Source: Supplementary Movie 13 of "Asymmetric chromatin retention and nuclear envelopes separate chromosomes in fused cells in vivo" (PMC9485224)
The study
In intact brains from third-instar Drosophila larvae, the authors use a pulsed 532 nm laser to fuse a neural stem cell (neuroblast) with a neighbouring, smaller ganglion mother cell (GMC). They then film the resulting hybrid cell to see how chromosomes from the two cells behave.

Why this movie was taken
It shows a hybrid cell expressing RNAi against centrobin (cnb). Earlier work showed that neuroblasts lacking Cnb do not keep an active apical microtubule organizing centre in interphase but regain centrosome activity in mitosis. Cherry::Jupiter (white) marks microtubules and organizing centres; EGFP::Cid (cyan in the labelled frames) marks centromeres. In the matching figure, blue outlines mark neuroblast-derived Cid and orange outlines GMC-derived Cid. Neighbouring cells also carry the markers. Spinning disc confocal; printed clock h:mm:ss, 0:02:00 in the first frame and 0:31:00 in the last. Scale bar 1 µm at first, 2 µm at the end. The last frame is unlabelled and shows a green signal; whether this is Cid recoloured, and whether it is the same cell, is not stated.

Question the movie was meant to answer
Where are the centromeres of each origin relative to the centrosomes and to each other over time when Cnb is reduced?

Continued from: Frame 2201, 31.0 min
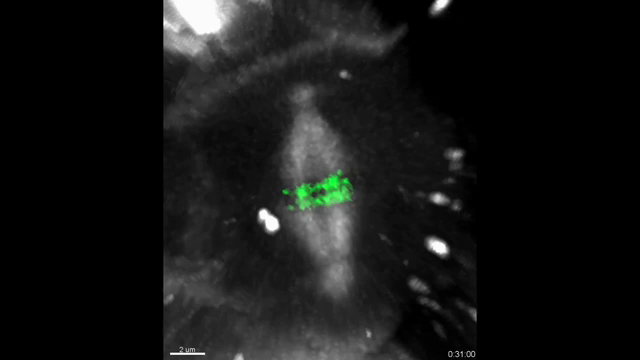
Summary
The neuroblast–GMC hybrid carried two chromosome sets in one cytoplasm, yet assembled one bipolar spindle and divided. Times are from the printed clock. At 2:00 the marked centromere groups lay in separate territories, probably two nuclei, with paired Jupiter foci at the neuroblast side. A GMC-side organizing centre brightened by 7:30. The groups drew together mainly between 13:30 and 14:30, first touched at about 15:00, and lay side by side until at least 21:00. Jupiter stayed dim among the centromeres until 22:30 and invaded by 23:00 to 23:30, probably at envelope breakdown, so the approach came before spindle capture.

The segmented view suggests four organizing centres, a pair on each side. Between 23:30 and 26:00 the outer neuroblast-side one swept about 8 µm to the GMC-side pair, and by about 27:30 there were two poles, probably with one and three centrosomes. The centromeres formed a shared plate from about 27:30, were in two rows by 31:00 to 31:30, and lay nearly 12 µm apart by 34:00. A furrow on the GMC side of the midzone left one large daughter, which through 39:00 kept a strong microtubule aster while its centromeres moved away from it, probably as its nucleus re-formed. The other daughter was lost from view.

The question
The movie answers this partly. With Cnb RNAi, the parental centromeres began about 8 to 9 µm apart. The neuroblast-derived set lay away from the paired foci, and the GMC-derived set was near the later GMC-side focus. In the segmented frames their centres closed from about 6 µm (13:30) to under 3 µm (14:30) and about 2 µm (18:00 to 21:00), both roughly 3 µm from one neuroblast-side focus at 18:00. From 22:00 the authors class all Cid as merged; it sat between the poles, and the plate at 27:30 to 31:00 was shared.

In a wild-type hybrid filmed in the same study (Movie 12), the GMC centromeres instead stayed a compact block near their starting side until a bipolar spindle had formed around the neuroblast set, then joined the edge of the plate. Earlier meeting with Cnb reduced fits a role for Cnb in keeping the sets apart, but this compares single cells. Early separation did not last into metaphase here, but intermixing is untraced. Interphase is barely sampled, distances are projected and knockdown is unmeasured, so Cnb's causal role stays open.

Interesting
First, a neuroblast-side centrosome apparently changed sides, passing through a multipolar arrangement to join the GMC-side pole. The hybrid may rely on clustering by a minus-end motor such as Ncd. I am fairly confident of the movement, less of each centrosome's parental origin. Centriole markers, photoconverted in one parent before fusion, and Ncd depletion would test this.

Second, the parental sets were still side by side at 21:00, and the plate kept a dense and a weaker lobe from 27:30 to 30:30. Parental sets may stay partly separate, as they do in the first zygotic division of *Drosophila*. Confidence is low, since uneven alignment would look similar. Differently coloured Cid in each parent, or photoconversion before fusion, would settle it.

Third, the aster in the larger daughter persisted to 39:00 despite Cnb RNAi. In the study's unfused Cnb-RNAi neuroblast (Movie 11) a bright apical focus also appears at first and fades over about 6 to 9 minutes, so this recording may simply end before shutdown. Incomplete knockdown or a GMC-derived centrosome behaving differently remain possible. Longer imaging with Cnb and pericentriolar markers would distinguish these.

